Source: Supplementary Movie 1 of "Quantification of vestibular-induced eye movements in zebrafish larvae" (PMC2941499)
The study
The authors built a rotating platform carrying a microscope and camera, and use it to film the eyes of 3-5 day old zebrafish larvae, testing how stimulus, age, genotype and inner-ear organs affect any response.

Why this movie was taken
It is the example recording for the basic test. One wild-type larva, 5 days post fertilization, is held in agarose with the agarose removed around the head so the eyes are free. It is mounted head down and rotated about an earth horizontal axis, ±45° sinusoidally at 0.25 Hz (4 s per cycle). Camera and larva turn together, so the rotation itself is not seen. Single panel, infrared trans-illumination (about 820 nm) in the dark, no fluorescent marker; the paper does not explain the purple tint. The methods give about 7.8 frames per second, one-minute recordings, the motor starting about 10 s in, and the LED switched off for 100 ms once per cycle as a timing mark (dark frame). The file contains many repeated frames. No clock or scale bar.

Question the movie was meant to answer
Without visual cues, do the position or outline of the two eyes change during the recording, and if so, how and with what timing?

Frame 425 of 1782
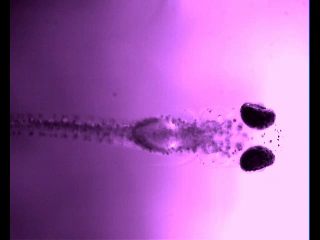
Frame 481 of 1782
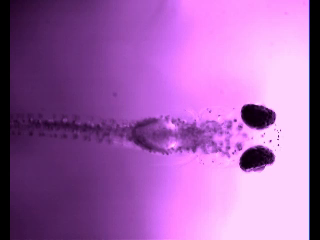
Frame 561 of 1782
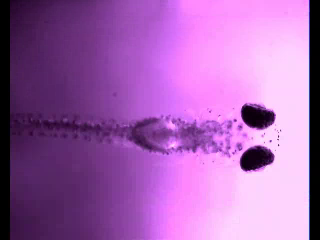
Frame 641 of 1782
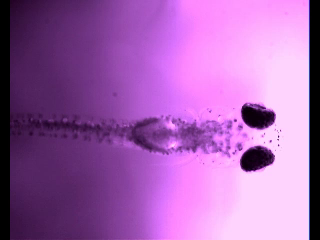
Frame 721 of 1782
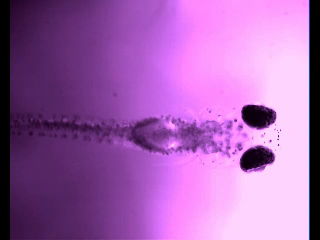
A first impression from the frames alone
Two reflexes may be running at once: a large roll response to gravity direction and a small horizontal response to the true plane of rotation. Seen: as the first eye rolls into exposure, both eyes often turn smoothly in the same rotational sense (partner's front toward the midline, first eye's away). The opposite roll often brings the reverse turn. Examples are first eye exposed with partner steep at 357 and 1069, and partner exposed and flatter at 425 and 1041. Geometry (inference): in a head-down fish rotated about an earth-horizontal axis, gravity swings left-right only if the axis is near dorsoventral. In head coordinates that is yaw, not roll. The large opposite vertical roll would then answer the sideways gravity component as if it were a roll tilt and would not stabilise gaze for the actual rotation. The small conjugate horizontal turn would be the truly compensatory part. If the camera views the dorsal side and the exposed eye is the elevated, ear-down eye, the slow turn has the compensatory sign. My earlier phrase that the roll partly stabilises gaze would then need revising. The horizontal part varies between cycles, so this is tentative.

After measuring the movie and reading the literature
Tilted zebrafish eyes roll and also turn together
In this one wild-type zebrafish larva, swung head-down in the dark, the eyes rolled in opposite directions and also turned slightly together against the swing in all 12 cycles measured. The source paper already describes both movements and reads them the same way.

A fish hung head down and swung about an axis through its back is, in head terms, turned left and right while gravity sweeps from ear to ear. The first reader proposed two responses: a large opposite roll to the gravity sweep, and a small shared horizontal turn that steadies gaze.

What could not be tested comes first. No second wild-type movie exists, and no movie records the in-plane angle under earth-vertical rotation or without utricular otoliths. Cause, and whether there are two separate reflexes, therefore stay open.

What is seen, in one larva, is both movements. The eye outlines change in strict antiphase, which is the roll, while the long axes turn together (correlation 0.93). Fast shared steps make the raw turn irregular: the raw fit explains only 30% of the variance and 3 of 12 cycles lose the phase. With steps above 2.5 deg excluded, the slow turn is compensatory in 12 of 12 cycles by all three outline measures, at 2.6-4.1 deg. The size depends on method, and one measure falls to 8 of 12 with a strict cut-off.

Rolling an eye could fake a shared turn by changing its outline. A simple model gives 2 deg or less peak-to-peak. In narrow phase windows the angle spans over 20 deg while roll hardly varies, with a correlation of the opposite sign to the cycle-wide one. Wild-type landmarks barely move. Some outline bias probably remains.

The sign is inferred twice: from Fig 4A, where the exposed eye is the lower one, and from the bright-light cdh23 mutant, whose optokinetic turn has the same phase (139 against 145 deg, ellipse). In the dark that mutant still turns about 1.2 deg, compensatory in 5 of 6 cycles by ellipse. That speaks against a purely vestibular turn; stray light or fluid wobble may supply up to a quarter of it. The comparison is one fish with one fish.

The source paper already reports this. Methods name both rotations in Movie 1, Fig 3A plots the in-plane angle, and the Discussion calls one a compensatory reflex and the other an ocular tilt reaction. All nine figures were opened. Figs 5, 7, 8 and 9 plot only axis ratio, which does not isolate the horizontal turn.

What remains is narrow: the source of the horizontal part. Force on otoliths gave roll without yaw in larvae, and untrained goldfish behave similarly. Re-scoring in-plane angle in the paper's existing controls, with fast steps removed, would decide between otoliths and canals.

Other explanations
1. Outline artefact of roll. By mirror symmetry it would look conjugate. For: Feret reads lower than ellipse in the wild type (2.6 against 4.1 deg), more so than in the bright mutant (3.5 against 4.1). Against: model 2 deg or less peak-to-peak, opposite within-phase correlation, wide angle range at similar roll. Likely adds a part; about 12% as main cause.
2. Fluid or mechanical wobble. For: the mutant in the dark turns 0.9-1.3 deg at the same phase in 5-6 of 6 cycles, and its landmarks move 0.1-0.4 px. Against: wild-type landmarks move 0.08 px or less. About 5% as main cause.
3. Residual vision under infrared. For: same phase as the bright optokinetic turn, and would also explain the mutant's dark remainder. Against: the seeing mutant turns only about 1.2 deg in the dark. 1 fish against 1 fish, so weak. About 8% as main cause.
4. Horizontal canals rather than otoliths. Not tested by in-plane angle anywhere in the paper. About 20% that they contribute materially.
5. Saccades and drift alone. Rejected for the slow phase (12 of 12 cycles), but they explain the irregular raw traces.

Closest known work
- PMC2941499 (nearest; source, opened): same two movements, same reading. Left as new: only the measured conjugacy, fast resets, slow-phase size and phase in one fish.
- PMC6113563 (passages opened): larval zebrafish, head up, earth-horizontal axis. Passages read score the linear VOR and use dorsal-ventral eye angle for optokinetic tests; no two-part split seen there.
- PMC11106485 (passages opened): adult goldfish, upright, sideways acceleration: vertical 12.5 deg/s, horizontal 0.3 deg/s before training and 3.4 after. Differs in age, posture and stimulus.
- PMC5606998 (passages opened): force on larval zebrafish otoliths rolls both eyes; no yaw or pitch seen. Speaks against a simple otolith source for the horizontal part.
- PMC5099239 (passages opened): Xenopus review; schematic of conjugate horizontal otolith reflex to left-right translation.
- PMC13091498 (passages opened): larval zebrafish vertical and horizontal tracking; warns of projection artefacts between axes.

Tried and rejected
- Medial-contour registration: about 1 deg, a result against a large turn, but it under-read the large turns too (slopes 0.19-0.31), so it failed its positive control.
- One multi-threshold run returned nothing and one failed on a wrong brightness gate; rerun in checks.
- Cumulative removal of steps left drift; replaced by slow-velocity fits with cut-offs of 1, 1.5, 2.5 and 4 deg.
- Roll was not compared in the mutant movie, because its axis ratio jumps when the lens joins the dark mask.
- Background brightness as a tilt record: usable only for motor onset.

